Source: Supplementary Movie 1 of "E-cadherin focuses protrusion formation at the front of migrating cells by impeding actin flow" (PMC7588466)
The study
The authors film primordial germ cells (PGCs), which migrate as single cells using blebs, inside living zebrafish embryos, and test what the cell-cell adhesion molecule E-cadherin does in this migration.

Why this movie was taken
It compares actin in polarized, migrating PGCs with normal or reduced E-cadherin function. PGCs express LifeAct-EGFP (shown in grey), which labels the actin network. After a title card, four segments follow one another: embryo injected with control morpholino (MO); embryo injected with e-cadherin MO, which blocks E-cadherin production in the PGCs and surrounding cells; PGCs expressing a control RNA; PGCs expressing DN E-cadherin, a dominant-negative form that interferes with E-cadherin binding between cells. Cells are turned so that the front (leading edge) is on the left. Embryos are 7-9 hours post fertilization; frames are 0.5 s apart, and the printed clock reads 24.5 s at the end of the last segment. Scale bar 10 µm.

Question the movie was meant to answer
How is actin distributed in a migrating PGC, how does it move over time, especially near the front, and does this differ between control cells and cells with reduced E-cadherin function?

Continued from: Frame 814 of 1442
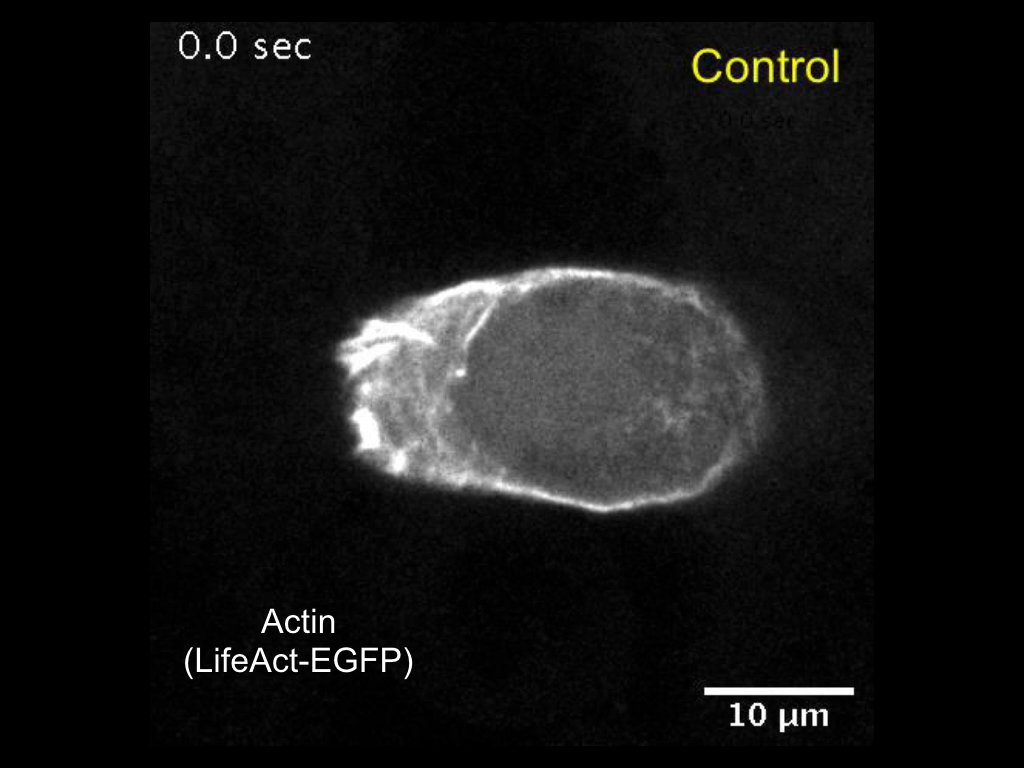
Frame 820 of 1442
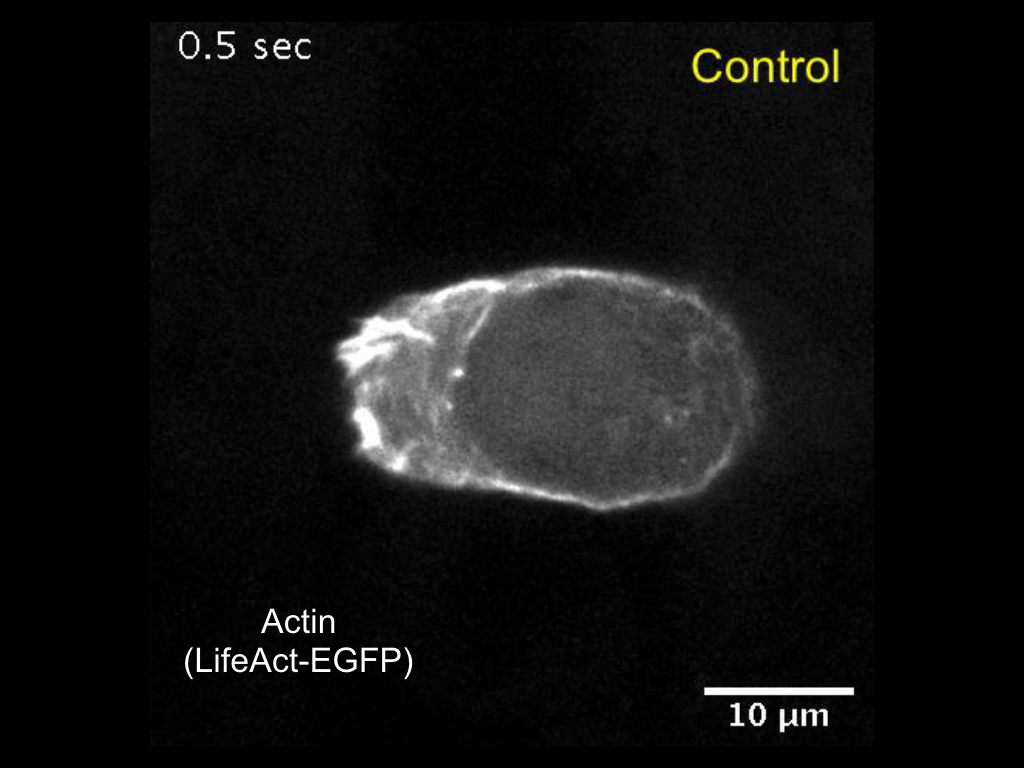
In half a second the control germ cell leaves its main actin architecture in place. The thick front bundles and the compact patch stay within about 0.1-0.2 µm of where they were, and the tip does not advance. At the few micrometres per minute that retrograde flow would probably run here, actin should move well under 0.1 µm in this time, so the stillness says nothing against flow.

LifeAct signal drops by about a sixth across the whole cell at once, body and rear halo included. Actin cannot disassemble everywhere in half a second, so this is a step in focus or exposure, and it accounts for most of the apparent dimming of the strand bordering the cell body. The neighbouring bright spot persists, and a second, smaller spot stands out along the same boundary; old cortex there may be breaking into foci, though the same focus step could reveal a spot. Small puncta in the rear half of the body also rearrange, and could be actin on moving vesicles.

The diffuse rear edge lies about 0.4 µm farther forward, but it shifts in the same step as the signal, so it is not good evidence of retraction.

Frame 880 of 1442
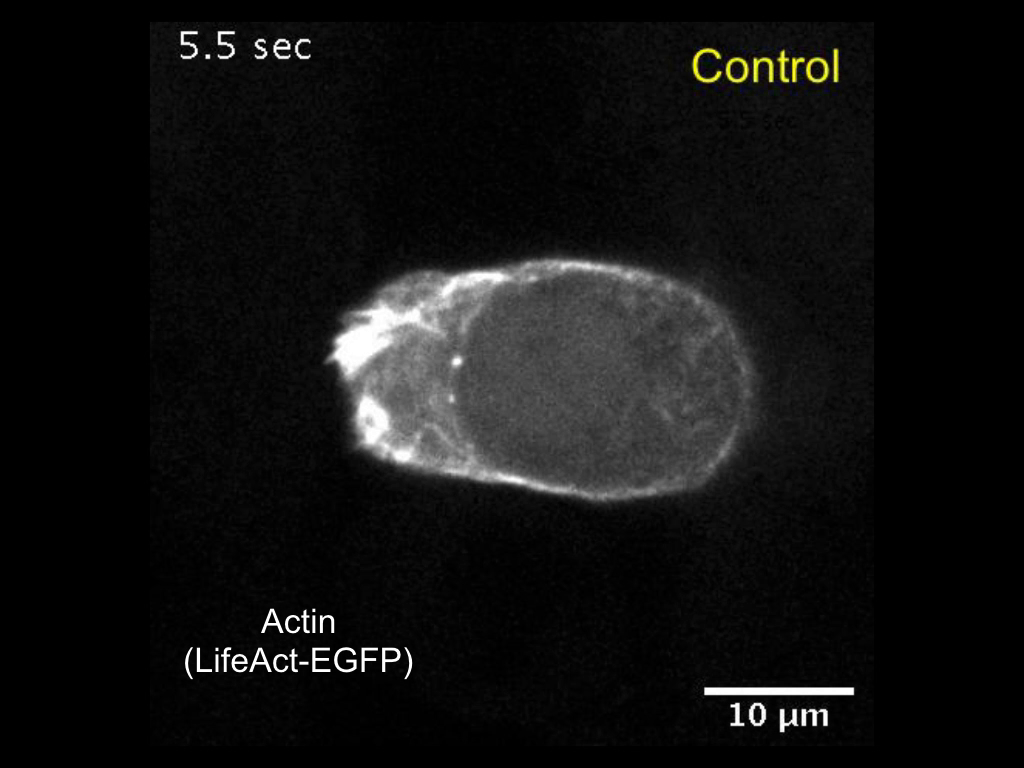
The control germ cell is strengthening one corner of its front while opening a bleb-like bulge beside it. The separate LifeAct-labelled bundles thicken and fuse into a dense wedge whose tip creeps forward about half a micrometre, probably through new polymerization plus contraction packing filaments together.

A slight swelling of the adjoining flank turns into a distinct dim bulge from about 3 s, rising roughly 1 µm relative to the body by 5.5 s. A bright cortical strand stays beneath it, so the membrane has probably separated from the older cortex under pressure; the patchy actin in the bulge could be early cortex reassembly. The whole cell also shifts about 0.5 µm toward this side, perhaps starting to turn that way, unless the embryo drifts.

The longest bundle's inner end reaches only about half a micrometre rearward, but actin features across the front drift back at about 6 µm per minute while the body barely moves along the cell axis. Retrograde flow is therefore likely, although bundle bending into the widening front could contribute. The opposite patch opens into a ring, perhaps as its core disassembles, and the body-bordering strand keeps fading. The rear has scarcely advanced.

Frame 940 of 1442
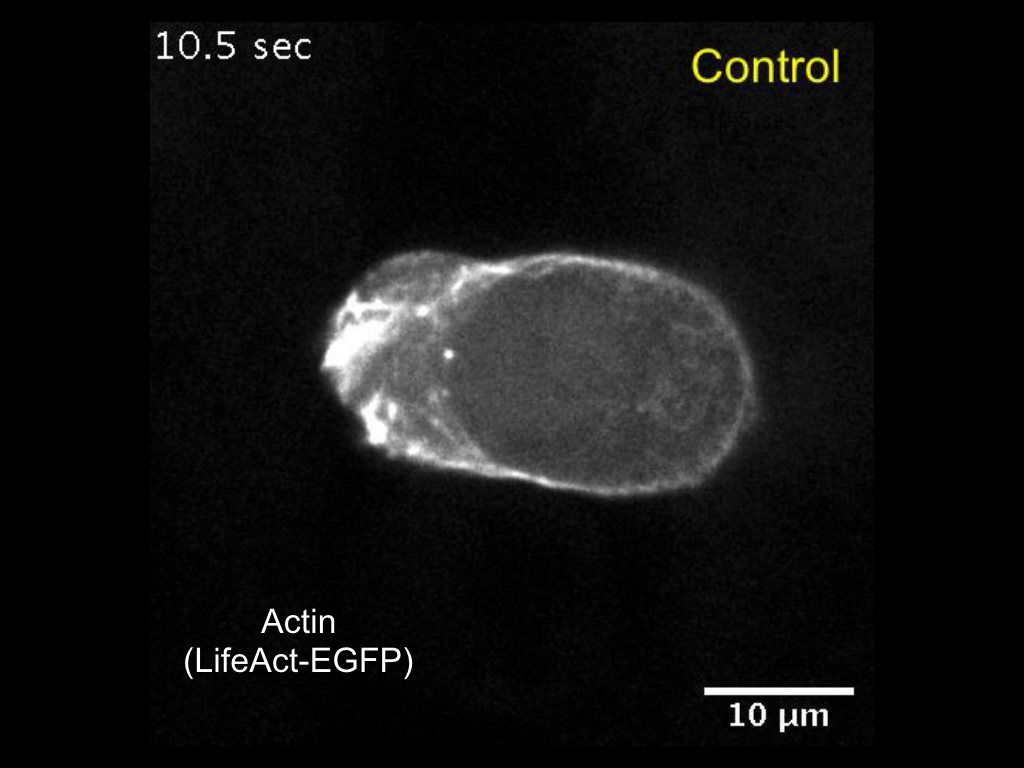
The control germ cell now gives clearer evidence of rearward actin flow at its front. The ring-shaped patch slides about half a micrometre toward the rear while the bright spot bordering the cell body moves about as far forward, so whole-cell drift cannot explain the patch's motion. Contraction probably pulls the patch inward; by 10.5 s its ring breaks into clumps. The inner end of the longest bundle fades rather than travelling farther, fitting disassembly.

Meanwhile the flank bulge swells about 1 µm more relative to the body, with a thin rim still much weaker than the cortex beneath it. That old cortex thins into a bundle, a node and a segment near the neck, perhaps opening paths for cytoplasm to enter the bleb. The cell as a whole keeps shifting toward this side, by another 0.4 µm, as if the bleb were redirecting it, although embryo drift cannot be excluded.

The dense wedge spreads along the leading edge as its tip advances about 0.4 µm, suggesting continued polymerization. The rear hardly moves, so the cell has reshaped its front and moved sideways more than it has advanced.

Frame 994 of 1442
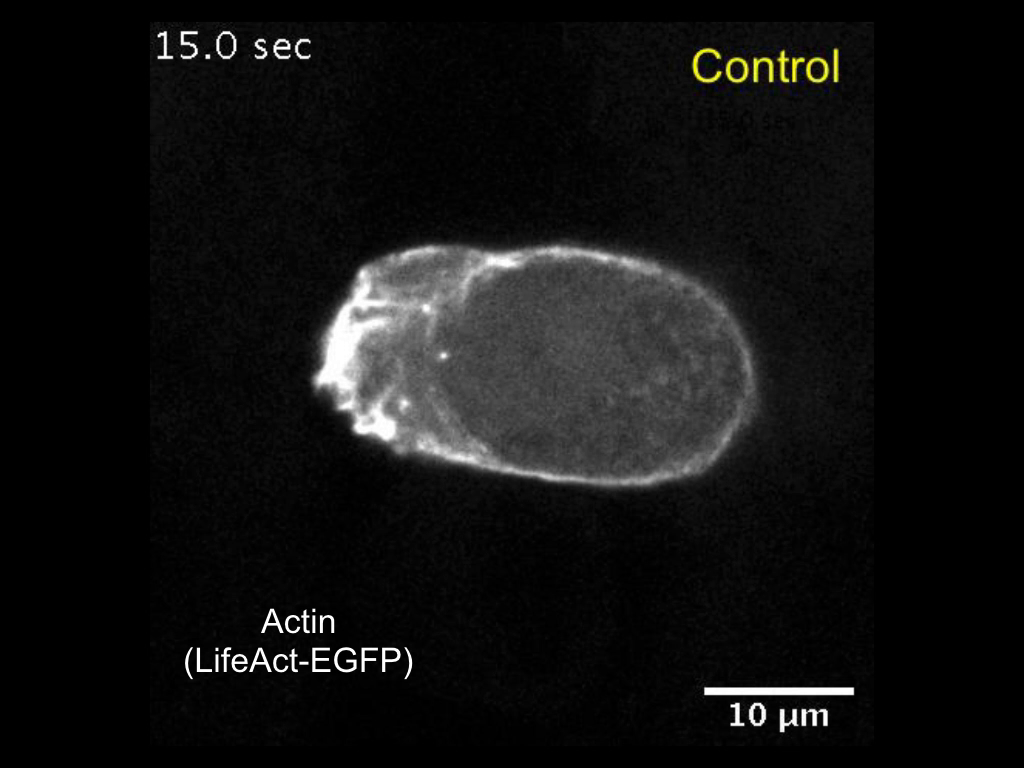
The control germ cell is turning its side bleb into actin-supported leading edge. The LifeAct signal along the bleb's rim becomes brighter and more continuous while its outward swelling all but stops, gaining no more than the slight sideways shift of the body. New cortex is probably restraining the membrane. The bleb's front shoulder still moves forward about 1 µm, squaring off the front, and the older cortex at its base thins, probably as it disassembles.

Rearward flow is now clearer: a spot from the broken ring moves back fairly steadily by about 0.8 µm, roughly 10 µm per minute, while the bright spot bordering the body moves about 0.3 µm forward. Meanwhile the tip advances about half a micrometre and small actin-rich points form along the edge, so assembly appears to replace what is drawn inward. The dense wedge hollows into a band along the membrane, fitting loss of its inner filaments.

From about 12.5 s, a faint strand appears along the body boundary, perhaps gathered older cortex. The rear stays put, so the front is still lengthening ahead of the body.

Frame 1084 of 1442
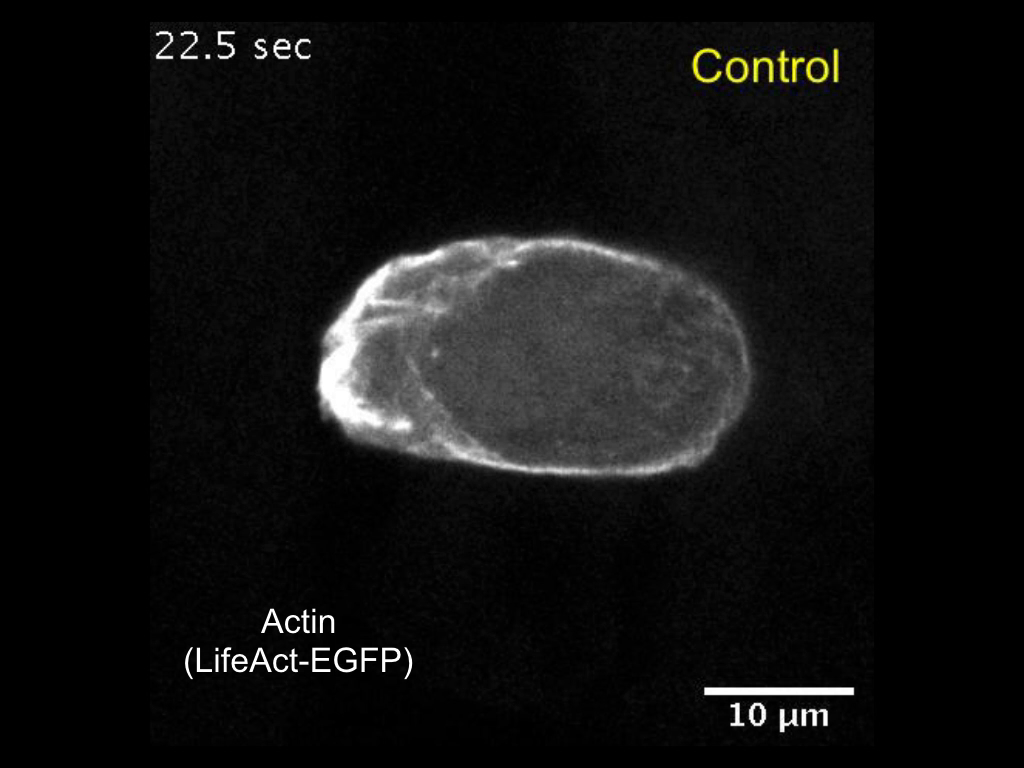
The control germ cell is contracting and consolidating its front after the protrusive phase. The LifeAct-rich rim of the former side bleb thickens, its squared shoulder slopes back by roughly half a micrometre and its side settles inward as the adjoining neck smooths out. Probably myosin is now tightening the bleb's reassembled cortex. The small actin points at the tip merge into a smooth, dense band by about 17.5 s, and the tip not only stops advancing but draws back about 0.3 µm.

Rearward flow continues: the spot from the broken ring moves back another 1.5 µm or so, at 10-15 µm per minute, while the spot bordering the body moves about half a micrometre forward. The travelling spot dims and joins a strand that sharpens along the body boundary, so flow may help build this arc, alongside remnants of older cortex.

On the side opposite the old bleb, clumps fuse and extend inward. By 22.5 s a dim, roughly 1 µm margin lies outside them, perhaps a new small membrane separation. The rear advances only about 0.3 µm, while the body continues its slow sideways shift toward the old bleb.

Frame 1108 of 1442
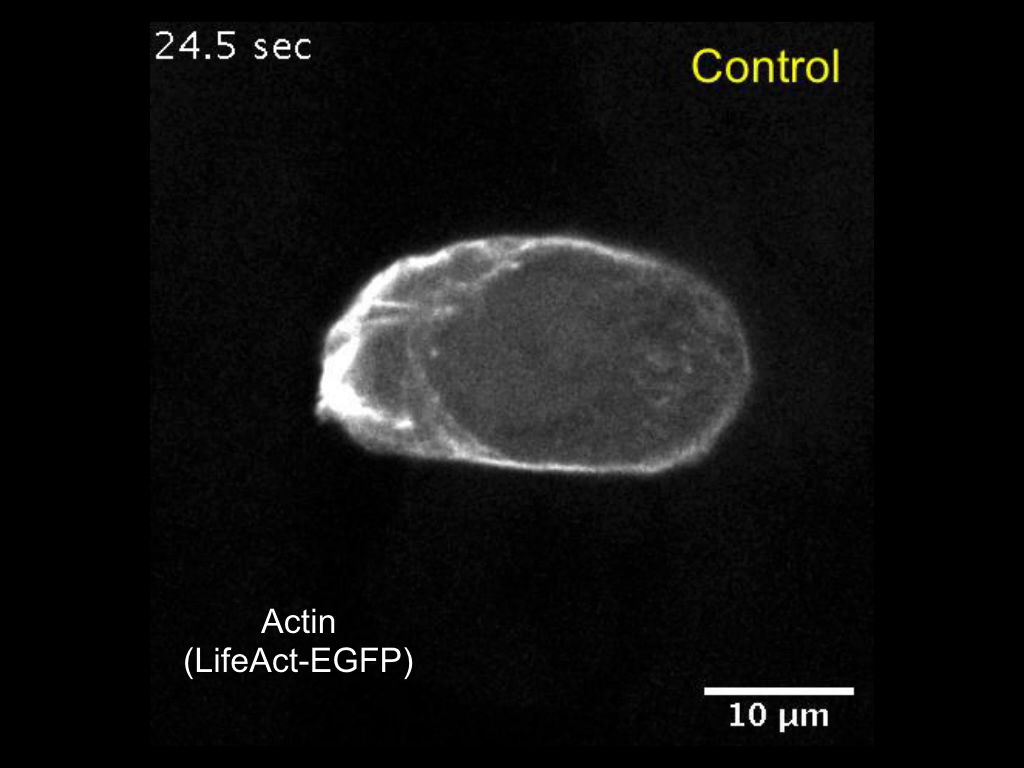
The control germ cell is opening a small new protrusion at the front, opposite the old side bleb. The dim margin outside the fused actin clumps swells by roughly half a micrometre into a rounded shoulder, while the LifeAct-dense band stays as its inner border. This supports the earlier suggestion of membrane separating from cortex under pressure; its diffuse signal may be early cortex reassembly. Short actin-rich points sharpen where it meets the tip, perhaps small filopodia or membrane anchors.

Flow is mixed. The inner end of the dense band barely moves, whereas actin behind the paired bundles moves rearward about 0.7 µm in these 2 s while the spot bordering the body stays put. That is near 20 µm per minute, somewhat faster than the spot followed earlier, so flow probably drives it with some help from realignment. The body-boundary arc softens and broadens.

The rear smooths a small kink without advancing. This control therefore couples persistent front-rich actin, local retrograde flow and repeated blebbing. Over 24.5 s it gained about 1 µm forward and about 2 µm sideways toward its first bleb, so it may be turning, although movement of the embryo cannot be separated from this.

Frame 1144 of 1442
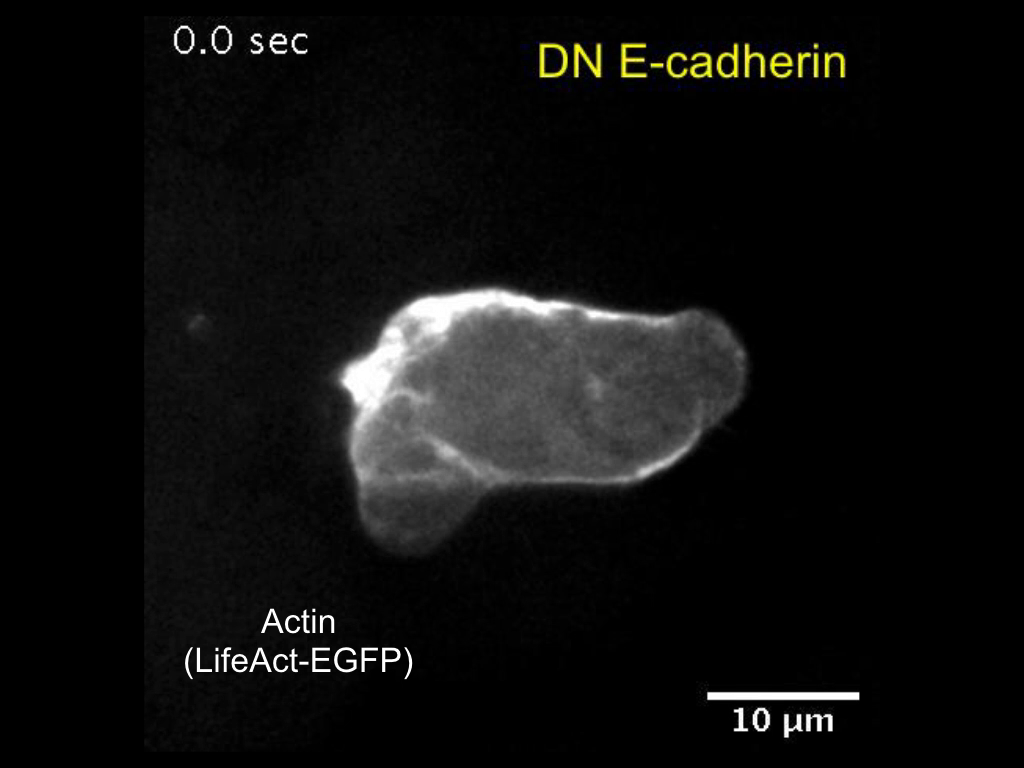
This is a new germ cell, expressing dominant-negative E-cadherin, and it still polarizes its actin with cadherin binding disturbed. LifeAct is densest in a pointed mass at the tip, which agrees with the depleted cell that front enrichment does not require normal E-cadherin function. Here, though, the enrichment is lopsided: a thick band continues from the tip along one flank, well behind the front.

On the opposite side, the cell has pushed out a rounded, actin-poor lobe about 8 µm wide, probably a recent bleb. Its rim is faint, and an actin strand crosses its base, probably the cortex from which the membrane separated. A second, oblique strand nearer the body could be an older cortex, suggesting successive blebs in this direction.

The rear ends in a rounded, weakly lined knob where one flank's cortex stops short. It may be a rear bleb or a contracting tail. Neither flow nor bleb growth can be judged from this first time point.

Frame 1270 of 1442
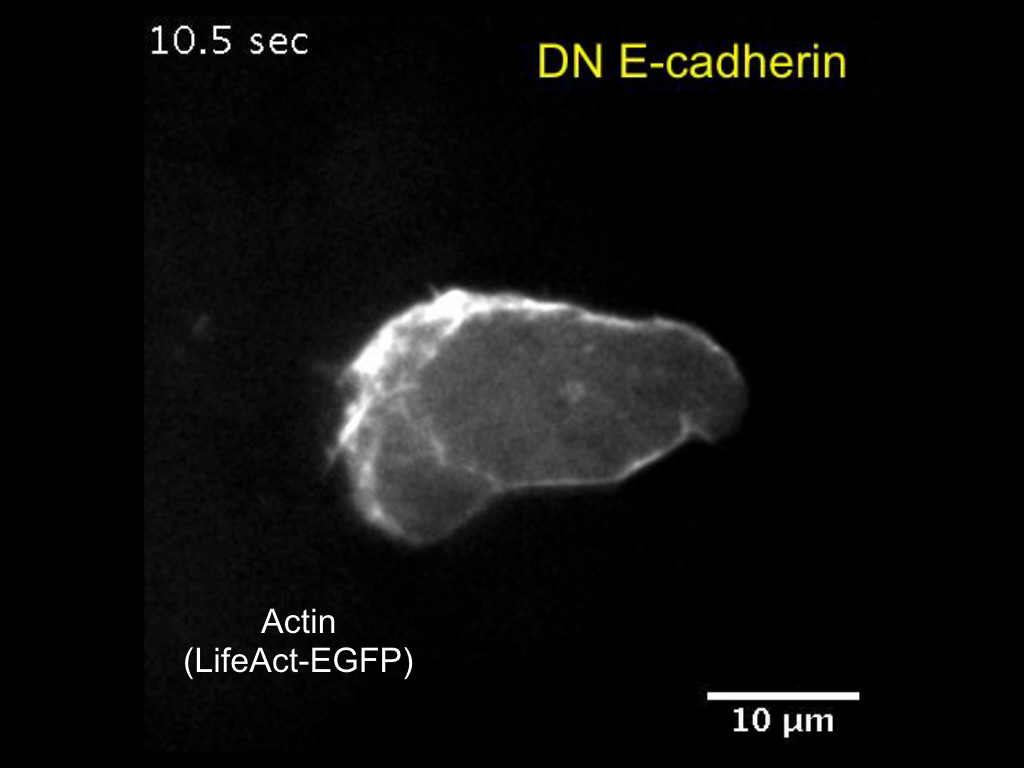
The dominant-negative E-cadherin germ cell is turning its actin-poor lobe into actin-lined front. A LifeAct-rich rim first strengthens where the lobe meets the tip, then spreads to its far end, while the strand across its base fades. This supports the bleb interpretation: new cortex assembles under the membrane as the old one disassembles. The lobe shrinks by about 0.7 µm, probably as this cortex contracts, and short actin points appear on the leading edge from about 3.5 s.

The dense tip mass loosens into a mesh and shifts roughly 1 µm back and toward the flank, while a spot inside the cell body moves about 1.4 µm forward. Retrograde flow thus probably persists with disturbed cadherin binding, though disassembly at the mass's outer edge could mimic part of it.

At the rear, one flank's cortical end moves about 1 µm forward and hooks inward, and the other's cortex extends around the knob, yet the rear tip stays put. Cortex is apparently contracting and reassembling there without retracting the cell.

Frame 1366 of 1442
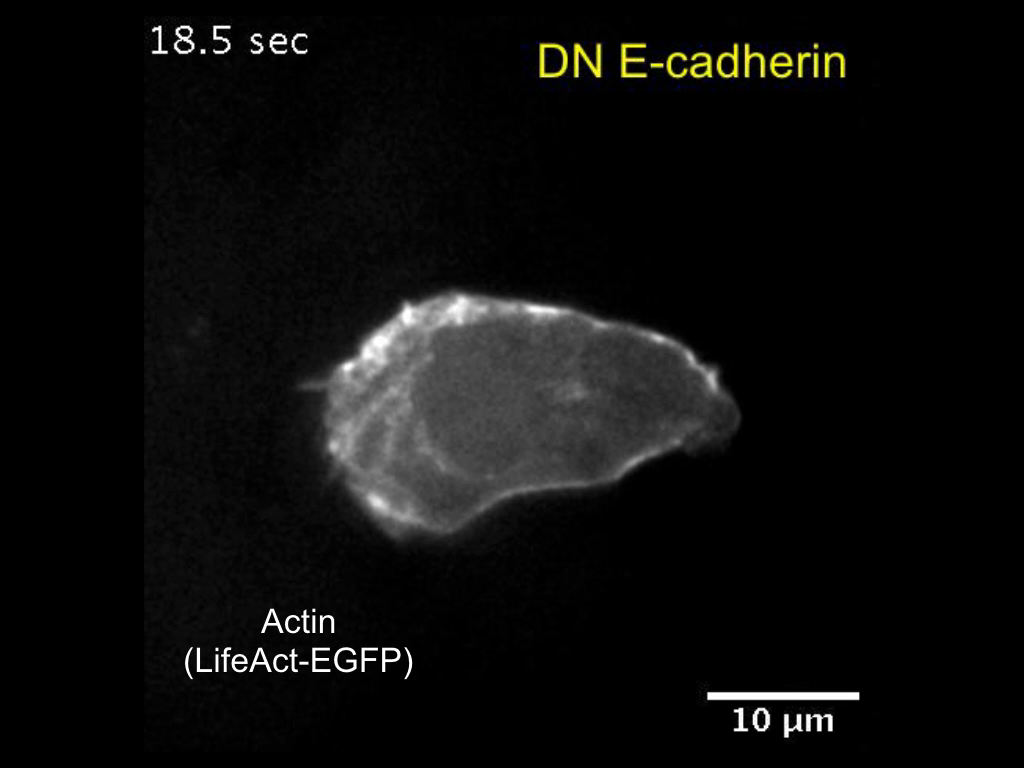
The dominant-negative E-cadherin germ cell now begins to pull in its rear while edging its front forward. From about 15 s, the rear tip moves forward by about 0.3 µm; the hooked flank cortex straightens and the weakly lined knob narrows, consistent with the cortical contraction suspected earlier. The leading edge gains about 0.8 µm and extends a filopodium-like actin spike roughly 2 µm long. This small step shows that disturbing cadherin does not abolish movement over seconds, but says little about its efficiency.

The former bleb merges into the front as its neck smooths out, and oblique LifeAct-rich strands spread through the previously loose network, probably by assembly and contractile bundling. The densest flank patch breaks into clumps and lags behind the advancing tip, but moves little relative to the body, so this interval adds only weak evidence for retrograde flow.

The strand at the bleb's base becomes a curved arc, then fades. It borders a smooth, rounded region, possibly the nucleus, so old cortex alone may not determine its shape.

